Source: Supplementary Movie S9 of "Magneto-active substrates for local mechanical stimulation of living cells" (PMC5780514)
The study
The authors build soft silicone (PDMS, about 20 kPa) cell substrates with magnetic iron-coated silicon micro-pillars embedded under a continuous, fibronectin-coated surface. Two electromagnets on the microscope stage create a field meant to tilt the pillars, so that single adherent cells can be mechanically stimulated locally.

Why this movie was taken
It is a test of the device with a living cell, an NIH3T3 mouse fibroblast stably expressing vinculin-eGFP (green; there is also cytosolic signal) and spread close to a pillar. Red dots are 0.2 µm dark-red fluorescent beads in a single plane just under the substrate surface, used as position markers. Single-panel epifluorescence overlay. The label at top right is the current in the electromagnets, from 0 A (first frame) to 5 A (last frame), increased gradually over 6 frames. The label is not a clock; the time between frames is not stated. The pillar is not labelled in the frames. Scale bar 30 µm.

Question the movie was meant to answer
What, if anything, happens to the substrate surface and to the cell as the electromagnet current is changed, where in the field, and how does it depend on the current?

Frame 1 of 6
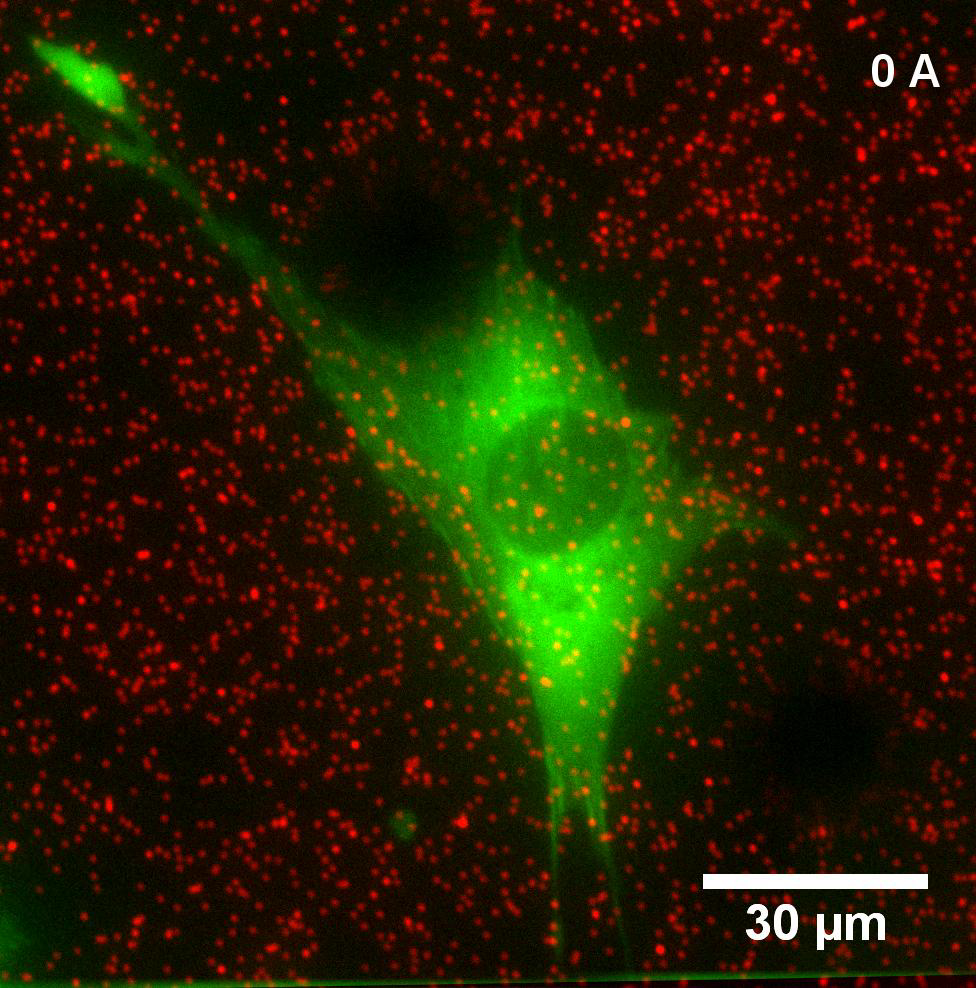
An NIH3T3 fibroblast grips the fibronectin-coated PDMS through integrins, and vinculin links those adhesions via talin to contractile actomyosin. From other work, force on talin exposes vinculin-binding sites and reinforces the link, so the cell both pulls on its substrate and senses being pulled. The experiment asks whether a magnetically tilted pillar can drag the continuous silicone surface, and whatever is anchored to it, over a local area. The beads just beneath that surface report its displacement independently of the cell.

At 0 A the cell is in its self-made mechanical balance: it is polarised and well spread, with a long process ending in a bright, probably thick tip, a short pointed protrusion, and thin trailing extensions at the opposite end. Its margin curves inward between the process and the pointed protrusion, as expected of a contractile edge held between anchorages. Vinculin-eGFP is mostly diffuse, brightest in the thick cytoplasm around the dimmer nucleus; few discrete adhesions can be resolved, since the cytosolic pool would mask them in epifluorescence.

Two dark, bead-poor areas, one cupped by that concave margin and one beyond the cell's opposite flank, probably mark pillars, where beads appear dim and blurred. This frame is the zero-field reference; it already includes any deformation caused by the cell's own traction.

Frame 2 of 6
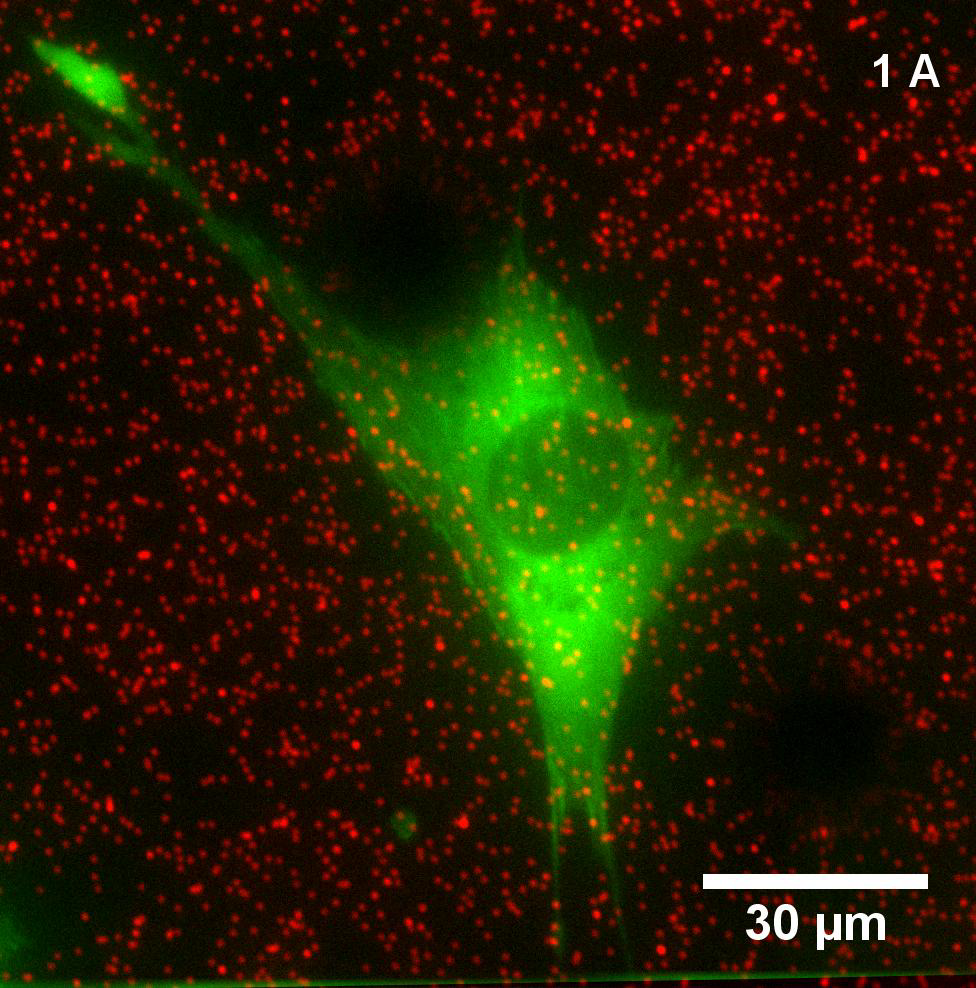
At 1 A both presumed pillars begin to drag the silicone, and the fibroblast's pointed protrusion is carried with it, though only slightly. Beads nearest the protrusion's tip move about 0.3–0.4 µm away from the pillar in the concave margin, beads on its opposite side about 0.25 µm the same way, and beads around the second pillar about 0.2 µm. The most distant beads move only about 0.1 µm. Displacement that peaks around two points and dies away with distance is what tilting pillars would produce; stage drift would move every bead equally. Some of the small distant shift is therefore probably the far reach of the elastic pull.

The protrusion travels with its beads, while the nuclear region shifts only about 0.15 µm, so the cell's anchorages appear to hold and its deformation is at most about 1%. Vinculin-eGFP shows no convincing redistribution, although small adhesion changes could hide under the cytosolic signal.

The response is small, probably because the magnetic torque is still weak against the elastic PDMS. In soft iron below saturation, torque typically rises faster than linearly with field.

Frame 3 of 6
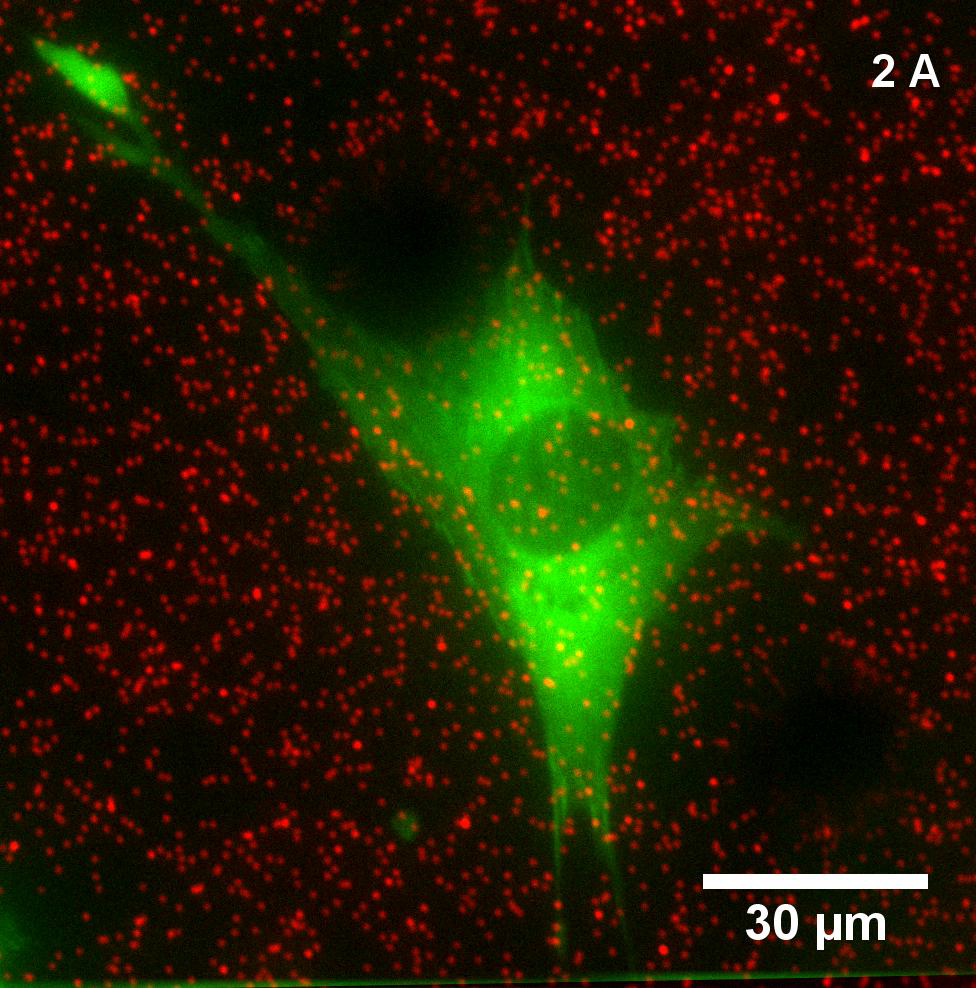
At 2 A both presumed pillars tilt clearly further, and the silicone drags the fibroblast's pointed protrusion with it. Beads beneath the protrusion move about 0.7 µm, and about 1 µm near its fine tip, away from the pillar in the concave margin. Beads behind this pillar move nearly as far, about 0.65 µm, toward it, so the surface is carried sideways as tilting predicts, not pushed outward. The step falls to about 0.3 µm at the nucleus and 0.2 µm far away. Around the second pillar it reaches about 0.5 µm in the same direction.

The protrusion and its fine tip travel with the beads under them, so the adhesions seem to hold and the cell is carried passively, not migrating. Ahead of the pillar the surface under the protrusion is compressed by about 3%; behind it, at the base of the long process, it is stretched by a similar amount. One cell is thus loaded in opposite senses at two sites.

Vinculin-eGFP shows no discrete recruitment; the protrusion brightens slightly, but so do the beads ahead of the pillar, which points to an optical change. The step is more than double that at 1 A, which fits a torque rising faster than linearly at low current.

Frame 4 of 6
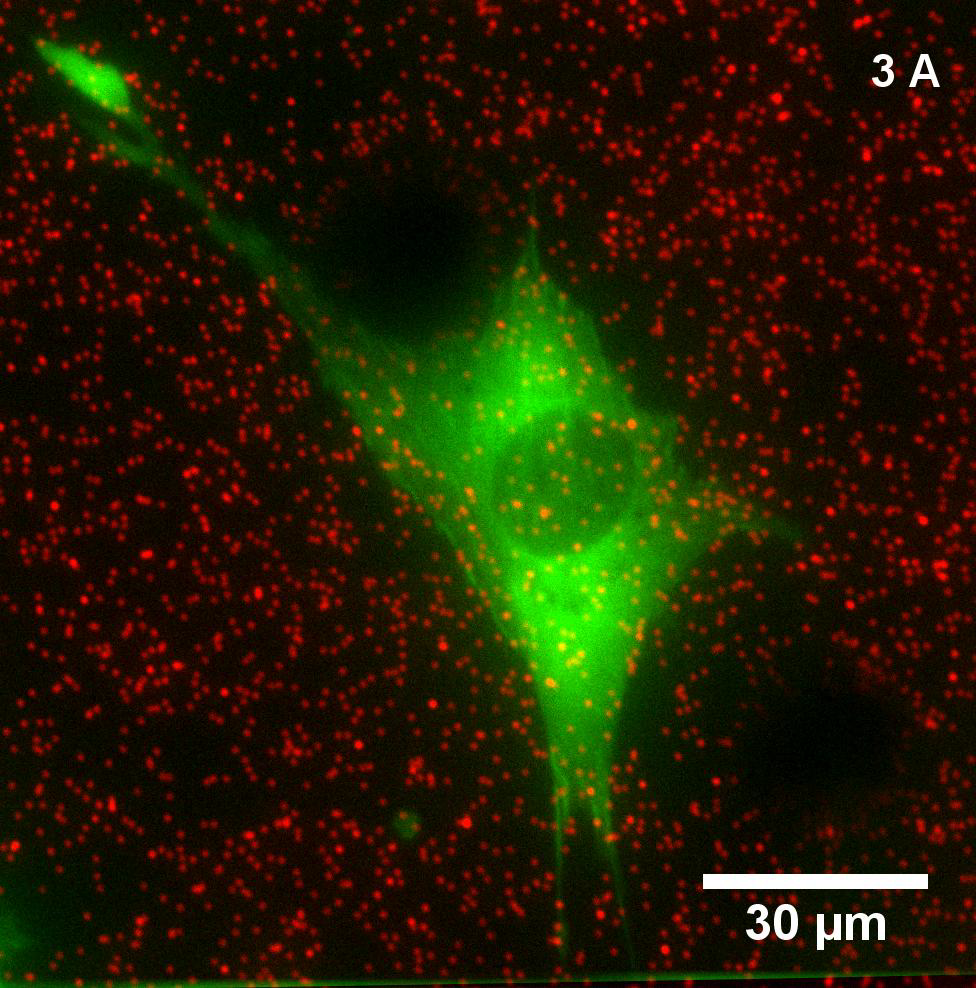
At 3 A both presumed pillars probably tilt by about as much again, shearing the surrounding silicone and the fibroblast attached to it. Beads under the pointed protrusion move another 0.7–1 µm away from the pillar in the concave margin, and those behind it move about 0.7 µm in the same direction. The step falls to about 0.4 µm further along the protrusion, 0.25–0.3 µm at the nucleus and 0.15 µm far away. Around the second pillar it is about 0.4–0.55 µm, and that pillar's dark zone lengthens along the direction of motion, as a leaning opaque post would make it.

The protrusion and its fine tip move with their beads, showing no slippage or detachment. Since 0 A the surface under the protrusion has been compressed by roughly 6% ahead of the pillar, while the base of the long process behind it has been stretched by 5–6%; under the nucleus strain is below 1%.

The protrusion's vinculin-eGFP signal has brightened and the base of the process has dimmed, but beads on the same sides change likewise, so this does not show vinculin recruitment. The step equals the previous one, so between 1 and 3 A the response is roughly linear, after the smaller start.

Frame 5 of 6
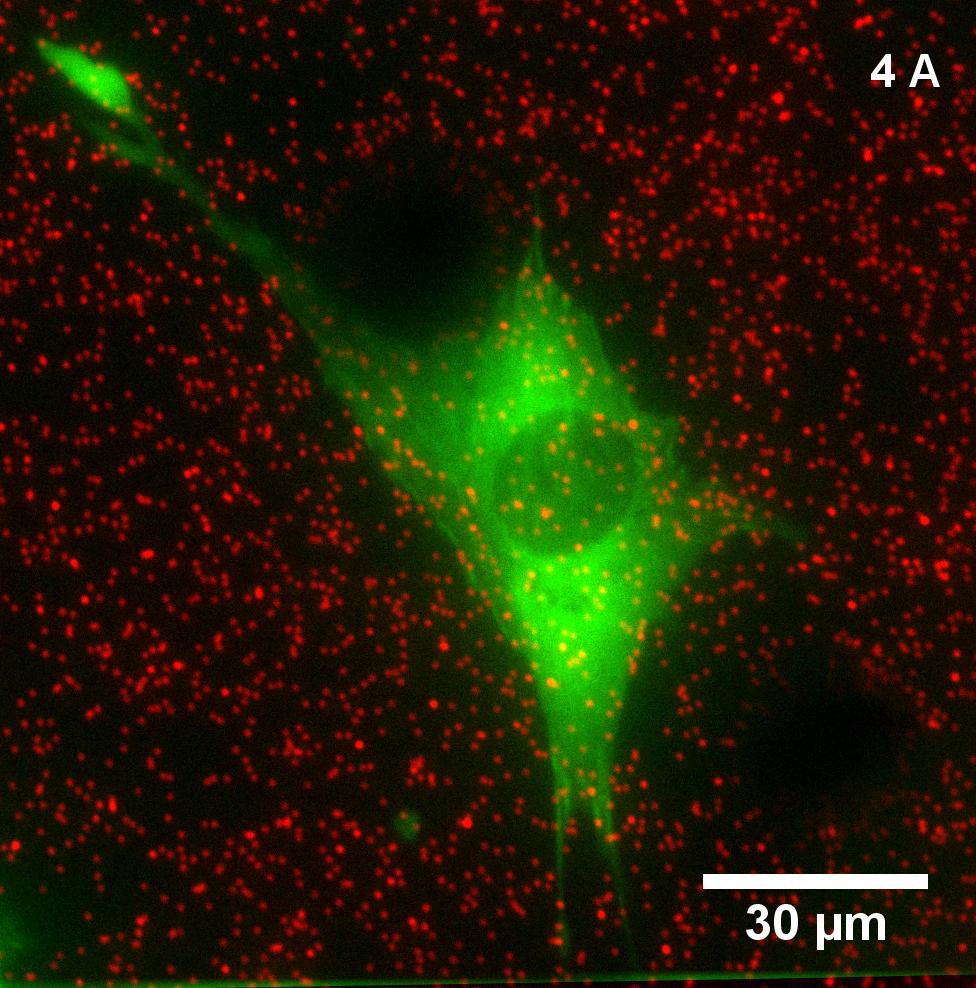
At 4 A both presumed pillars probably tilt a little further, still carrying the silicone and the attached fibroblast sideways, but with a smaller increment than at 3 A. Beads under the pointed protrusion advance about 0.5–0.65 µm in the same direction, and beads across the pillar about 0.4 µm. The step fades to about 0.15–0.2 µm at the nucleus and 0.1 µm far away. Around the second pillar beads move another 0.2–0.4 µm, clearly more than distant ones.

The protrusion's fine tip again follows its beads without visible slippage. The added load falls mainly on the parts of the cell flanking the pillar: compression under the protrusion reaches about 9%, and stretch at the base of the long process 7–8%, while the nuclear region is hardly strained. Vinculin-eGFP shows no clear recruitment, and no edge extends or retracts independently of the substrate.

The smaller step at both pillars shows the response starting to level off. Saturating iron or electromagnet cores, or growing elastic resistance, could explain it, but this movie cannot separate them.

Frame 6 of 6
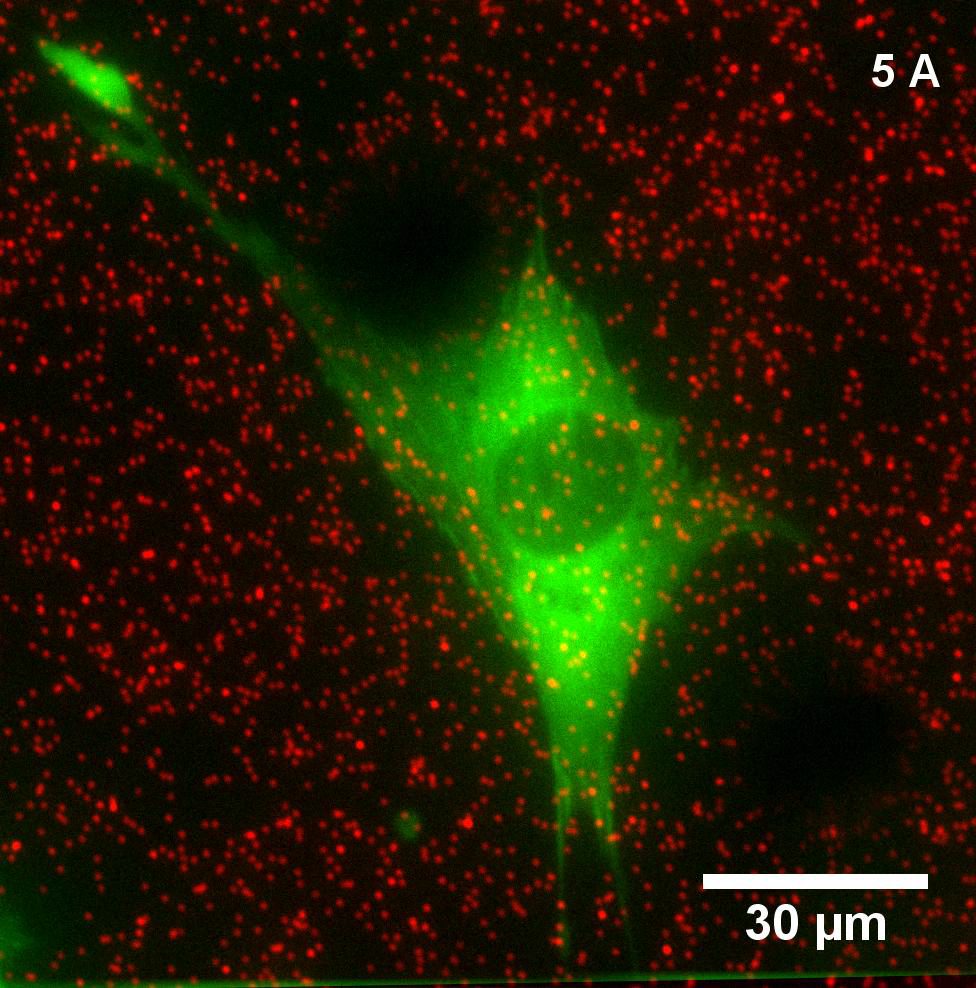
At 5 A both presumed pillars probably tilt slightly further, but the pull on the silicone and fibroblast keeps levelling off. Beads under the pointed protrusion move another 0.3–0.45 µm in the same direction and those behind the pillar about 0.3 µm. The step falls to about 0.15 µm at the nucleus and 0.1 µm far away; around the second pillar it is about 0.2 µm.

Summed over the series, the surface beneath the protrusion has travelled about 2.6 µm, and 3.3 µm at its fine tip, against about 0.6 µm far away. Its steps were small to 1 A, largest and equal from 1 to 3 A, then progressively smaller: an S-shaped dependence, consistent with magnetic saturation, elastic resistance or both. The second pillar follows the same curve at roughly two thirds of the size.

The protrusion's tip still moves with its beads, so its anchorage appears to have held throughout. The protrusion ends up compressed by about 10% along its most shortened direction, and the base of the long process stretched by about 8%. With no independent edge movement, and vinculin-eGFP brightening only where beads brighten too, the visible response is passive; finer adhesion signalling could escape detection. Without a return to 0 A, elastic recovery remains untested.

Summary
This NIH3T3 fibroblast is anchored to fibronectin-coated silicone through integrin adhesions. From other work, force stretches talin in these adhesions and lets vinculin bind and reinforce them (PMC7305319), so moving the substrate loads the cell. The movie gives current rather than time. At 0 A (frame 1) the cell rests in its own tension balance, with a concave margin cupping one presumed pillar and a second pillar beyond its opposite flank. At 1 A (frame 2) the surface around both already shifts slightly. At 2 and 3 A (frames 3 and 4) the silicone and the pointed protrusion are carried sideways together in two equal, larger steps, probably because the pillars tilt. At 4 and 5 A (frames 5 and 6) movement continues in smaller steps. The protrusion's tip has then travelled about 3.3 µm, the nuclear region about 1 µm and the most distant beads about 0.6 µm. The surface under the protrusion, ahead of the pillar, is compressed by about 10%; the base of the long process, behind it, is stretched by about 8%. The anchorage holds visibly, with no retraction, migration or clear vinculin recruitment.

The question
The surface deforms locally and carries the cell with it. Displacement is largest beside the two presumed pillars and falls roughly inversely with distance: around the first, about 2.8 µm at 10 µm, 1.2 µm at 30 µm and 0.6 µm beyond 70 µm. That is how an elastic sheet loaded at points behaves, so much of the distant shift is probably the tail of the pull; a small drift cannot be excluded. The second pillar responds at roughly two thirds of the strength. The response is detectable at 1 A, steepest and nearly linear from 1 to 3 A, and levels off through 5 A.

The movie answers clearly for substrate and passive cell movement (frames 1, 4 and 6), and partly for current dependence, with one ascending series. It does not settle active cell response or reversibility: intervals are unknown, and the field is never switched off.

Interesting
First, the pillars probably lean beneath the surface. Ahead of the first pillar beads brighten by about 30%; behind it they dim, without becoming visibly broader, and the second pillar's dark zone lengthens along the motion. An opaque post shading the light path differently as it leans fits better than simple defocus, although some out-of-plane bending may add. Confidence is moderate; bead z-stacks at each current would test it.

Second, vinculin-eGFP brightens at the protrusion and dims behind the pillar, but the beads do likewise, so this is probably optical. The protrusion follows its beads without slip, and the surface moves almost as far under the cell as on the bare side of the pillar, as expected of a passive passenger. Yet mouse fibroblasts stretched on silicone raise their traction at once (PMC6299284), so an active response could go unseen. In the companion movie, another cell stimulated repeatedly shows new protrusions minutes later, though without an unstimulated control cell. Confidence is high for no large slip, low for no recruitment; TIRF imaging with a vinculin tension sensor would help.

Third, the concave margin already skirts the pillar at 0 A. The cell may sense local stiffness or topography, or this may be chance. Confidence is low; mapping many cells around pillars and non-pillar controls would tell.

